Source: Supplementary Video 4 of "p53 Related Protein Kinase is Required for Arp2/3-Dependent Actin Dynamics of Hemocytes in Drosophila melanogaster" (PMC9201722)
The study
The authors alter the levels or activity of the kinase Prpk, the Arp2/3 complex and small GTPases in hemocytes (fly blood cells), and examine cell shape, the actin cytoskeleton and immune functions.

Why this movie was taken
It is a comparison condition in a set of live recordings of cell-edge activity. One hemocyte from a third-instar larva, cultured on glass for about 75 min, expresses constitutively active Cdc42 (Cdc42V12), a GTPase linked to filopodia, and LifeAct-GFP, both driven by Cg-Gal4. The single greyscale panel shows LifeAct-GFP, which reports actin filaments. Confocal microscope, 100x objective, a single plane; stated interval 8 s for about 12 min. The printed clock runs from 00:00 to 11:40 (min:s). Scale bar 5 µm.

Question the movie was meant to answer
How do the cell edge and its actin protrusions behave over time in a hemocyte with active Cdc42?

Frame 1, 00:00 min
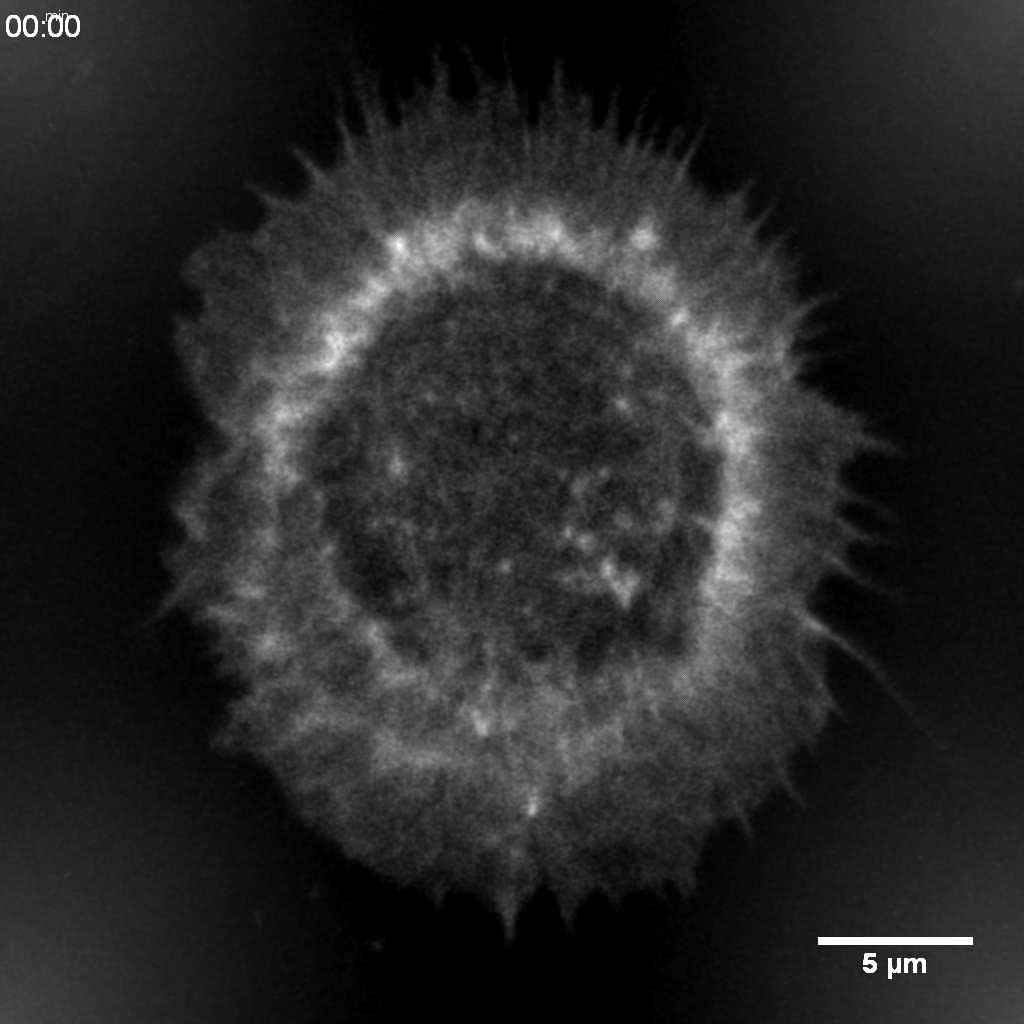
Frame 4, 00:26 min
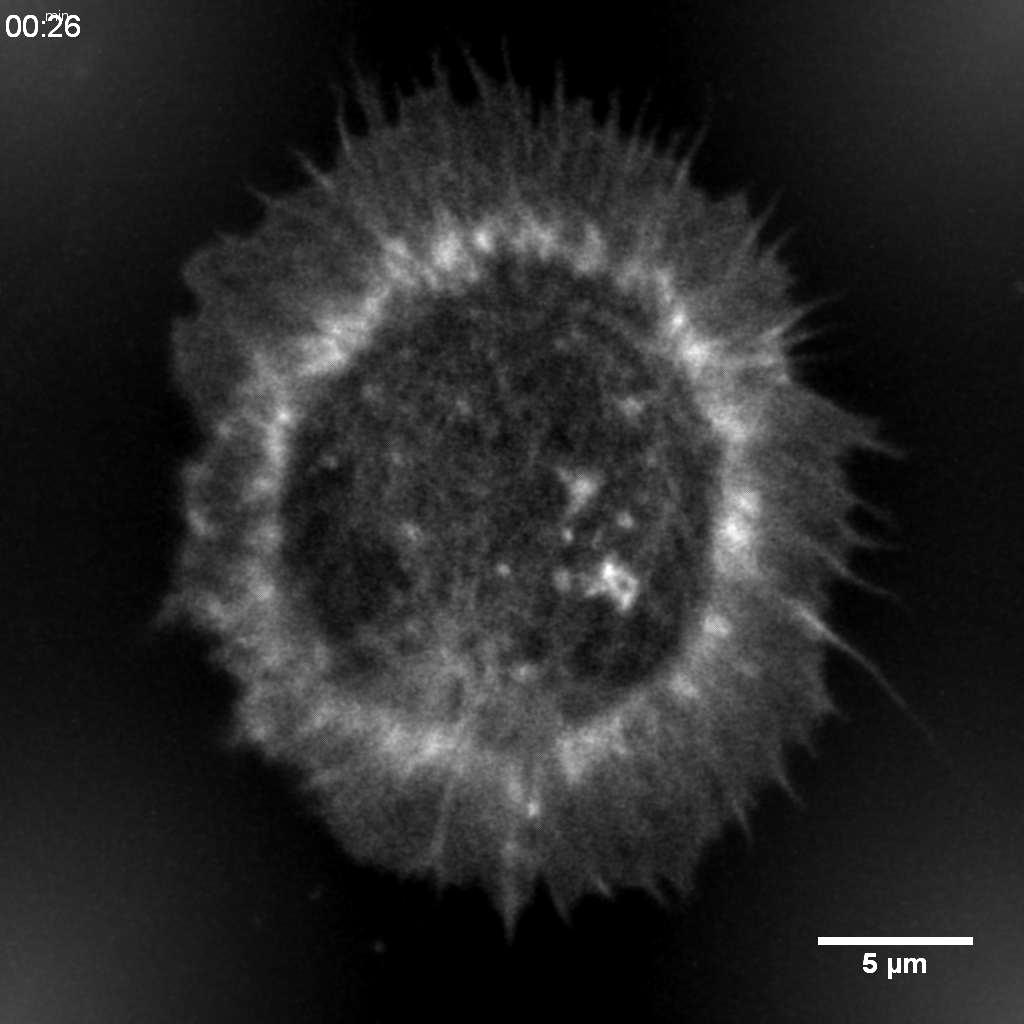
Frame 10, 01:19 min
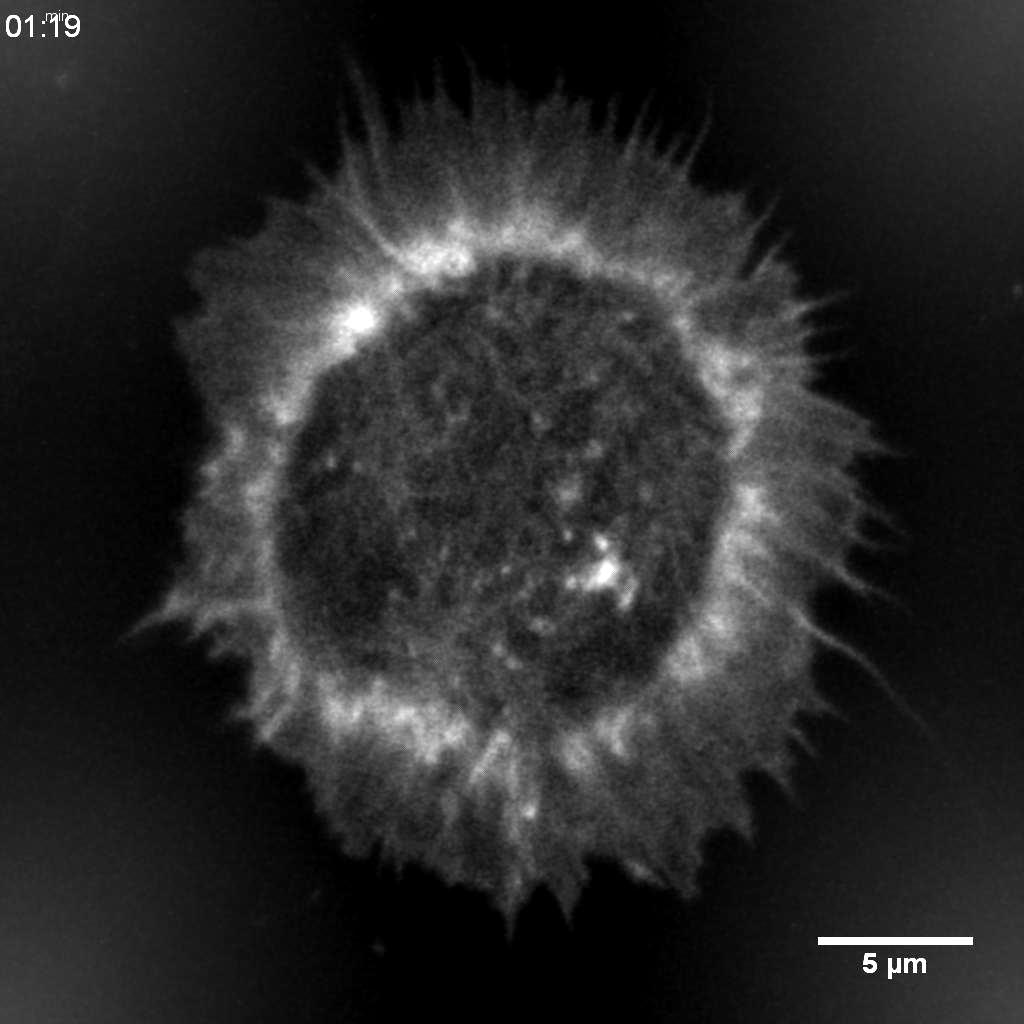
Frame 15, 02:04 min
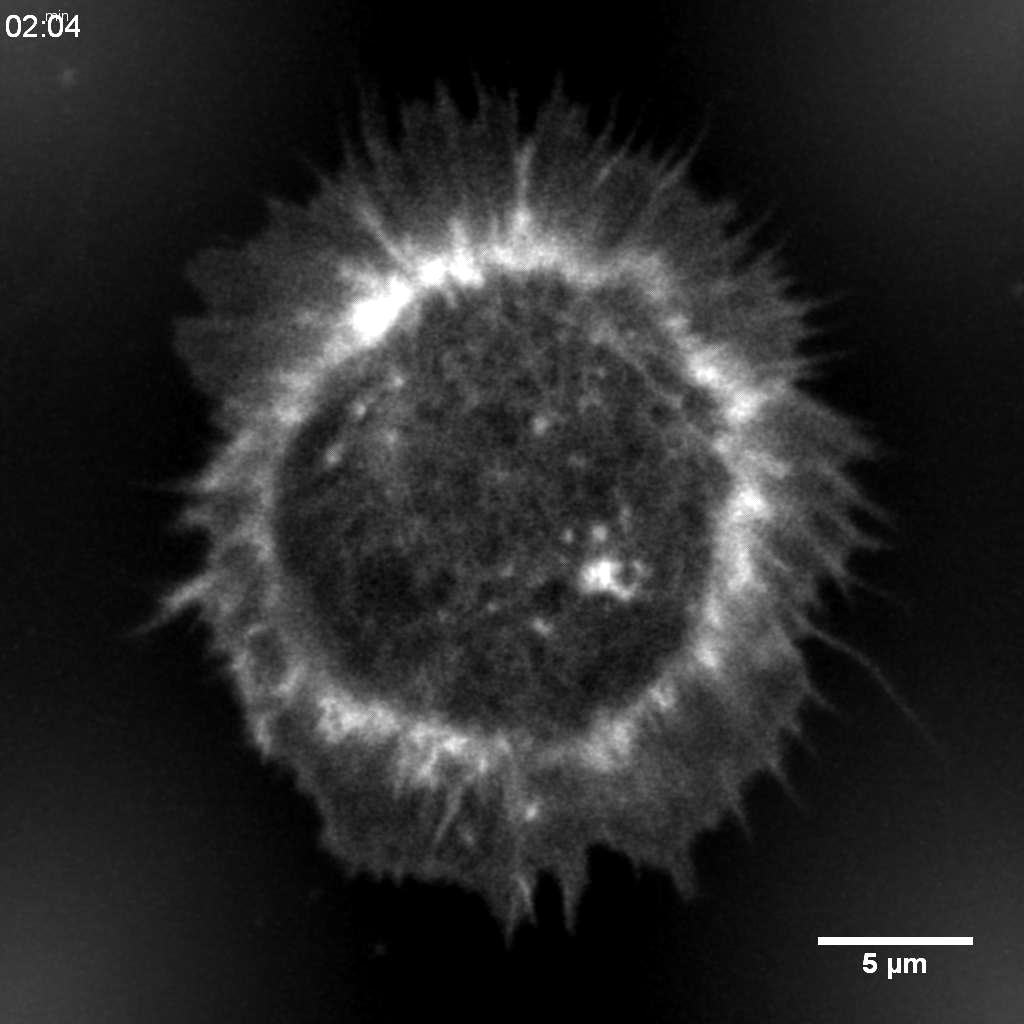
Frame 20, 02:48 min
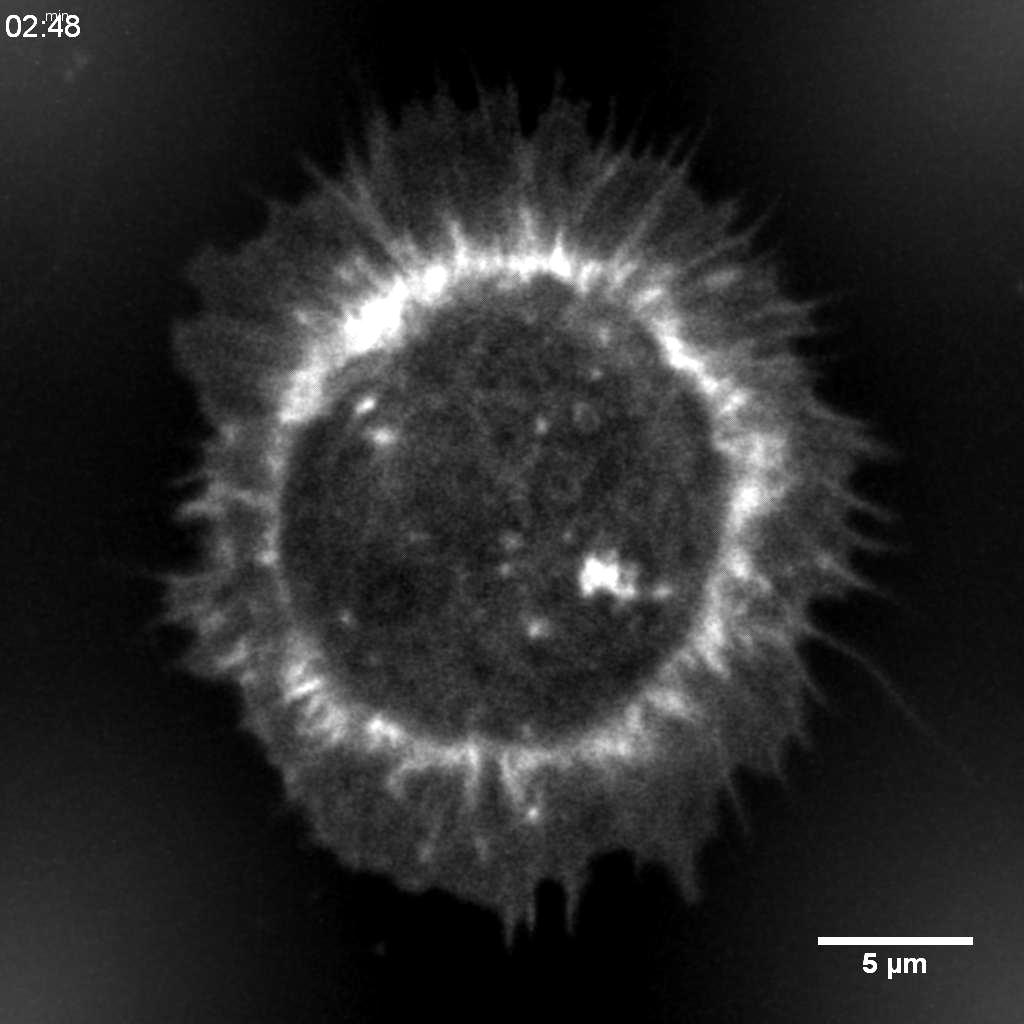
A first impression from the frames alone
A fixed actin punctum in the sheet, through which a radial rib forms and dissolves twice. The punctum can be recognised at nearly the same place throughout, while the ring moves relative to it and a rib links through it around frames 46-59 and again around 68-77. Free sheet actin should be carried inward by flow, so a punctum that stays put and sits on two successive ribs suggests an anchored bundling site such as an adhesion (inference). A speck on the glass is an alternative, but would not obviously attract ribs.

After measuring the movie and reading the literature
Actin rib twice appears on one fixed spot
In one fly blood cell with active Cdc42, a tiny actin spot stays fixed to the glass for most of 12 minutes; two radial actin ribs form on it in turn and the spot blurs into each and then returns, but other nearby ribs missed it and a spot-free neighbour rib behaves much the same, so an anchor is likely but unproven.

What cannot be tested comes first: this is one cell, one spot and two ribs on it, with no adhesion or myosin marker and no perturbation.

The observation holds. A spot about a third of a micron wide sits in the thin sheet of a hemocyte taken to express Cdc42V12. It is the only stationary punctum found in the sheet. It drifts with four faint specks on the glass outside the cell; with drift removed it deviates by a median of 0.05 µm and at most 0.19 µm, while the bright ring on that radius moves in by over a hundred pixels. Two ribs then form on its radius, at about frames 43-61 and 67-77, each within 0.16 µm.

Is that more than chance? I compared the spot's angle with all others, masking the spot. In frames 41-80 it carries a rib more than 97-99% of other angles. In frames 1-40 it shows no preference at all. Two earlier ribs and a short tongue passed 0.4-1.0 µm to either side, so the site took 2 of 4 nearby ribs. Having two rib episodes at one angle is itself common (9-45% of angles, by threshold).

During each rib the spot becomes a streak, loses about half its contrast and then returns in place. A constant speck does not explain this: adding one to the same frames gives contrast of 83-91, against 34-36 observed. Outside specks stay visible, so stage focus is not the cause.

A neighbouring rib at 108 degrees, without a detected spot, appears in the same two windows and in the second also extends inward. Rib timing and inward growth are therefore regional and not special to the spot. Rib 1 ends at the spot, but rib 2 soon runs past it.

The best reading, about 60%, is an adhesion-like anchor at the root of a radial bundle. That the spot causes the rib is inference. The main rival is that fixed marginal spikes set where ribs form and the spot only marks one root.

The paper uses this movie for edge velocity (Fig. S2). Its other Cdc42V12 panels are fixed cells (Figs 2, S1D, S6B), and no passage read mentions the spot. The nearest opened paper, on filopodia shaft adhesions in fibroblasts, already describes fixed sites with radial bundles in a cycling sheet. What may be left as new is the reversible spot-to-rib change, seen twice at one site. No other movie could test it fairly, and file smoothing limits timing to about 35 s.

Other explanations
1. Rib position set by the fixed marginal spikes; the spot is a marker on a spike root, not the cause: about 25%. For: many ribs keep fixed angles, the 108 degree rib recurs and extends inward without a spot, and a thin filament joins the right-hand spike to the spot at f42-50. Against: rib 1 ends at the spot and the spot persists between ribs. This shares the anchored-site idea but removes the causal role.

2. Constant fluorescent speck on the glass: about 5%. For: near optical limit in size, drifts with the glass. Against: test run. Adding a constant spot to the rib frames gives contrast 83 and 91 at this site (67 and 73 on the 108 degree rib), but 34 and 36 are observed; maximum pixel 150, so no saturation. A non-fluorescent speck gripped by the cell remains possible and would count as an anchor.

3. Podosome-like core or endocytic actin patch: about 10%. For: round LifeAct spot; LifeAct cannot separate it from an adhesion. Against: in the peripheral sheet, on a bundle, turning into a streak.

4. Focus change hiding the spot: unlikely at stage level, since outside specks stay visible. Local change in sheet height not excluded.

5. Coincidence of position: not fully excluded. Two events in one cell are not independent, and the first half shows no preference.

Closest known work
Nearest: PMC4167701 (opened by keyword). Filopodia shaft adhesions keep their radial actin bundle and mature with local lamellipodial advance and retraction, in fibroblasts with integrin-GFP. Same: fixed site, radial bundle, cycling sheet. Left as new: a hemocyte, and the spot-to-streak-and-back change seen twice at one site; I did not see this in the passages read.

PMC2535565 (opened by keyword): outer ends of radial stress fibres stay put while material flows inward; nascent adhesions slow flow locally.

PMC3312244 (opened by keyword), review: dorsal stress fibres elongate from focal adhesions toward the cell centre.

PMC8610420 (opened by keyword): stationary adhesions with actomyosin segments in Drosophila follicle cells; bundles long lived.

PMC6432709 (opened by keyword): Ena/Fascin bundles in Drosophila macrophage lamellipods; no fixed anchoring spot in passages read.

PMC5651867 (search result only): repeated filopodia growth, but outward.

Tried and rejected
Constant speck: rejected by spot injection. Stage drift as cause of fixity: corrected with four outside specks. Stage defocus: outside specks stay visible. 'The spot attracts any nearby rib': rejected, 2 of 4 ribs bypassed it and f1-40 shows no preference. 'Recurrence is special to the spot': rejected. 'Inward extension is special to the spot': rejected, the 108 degree rib does it in window 2. Sheet-flow matching was too weak to use as proof. Spot fits fail in f46-56 and f70-75 and were not used for position.

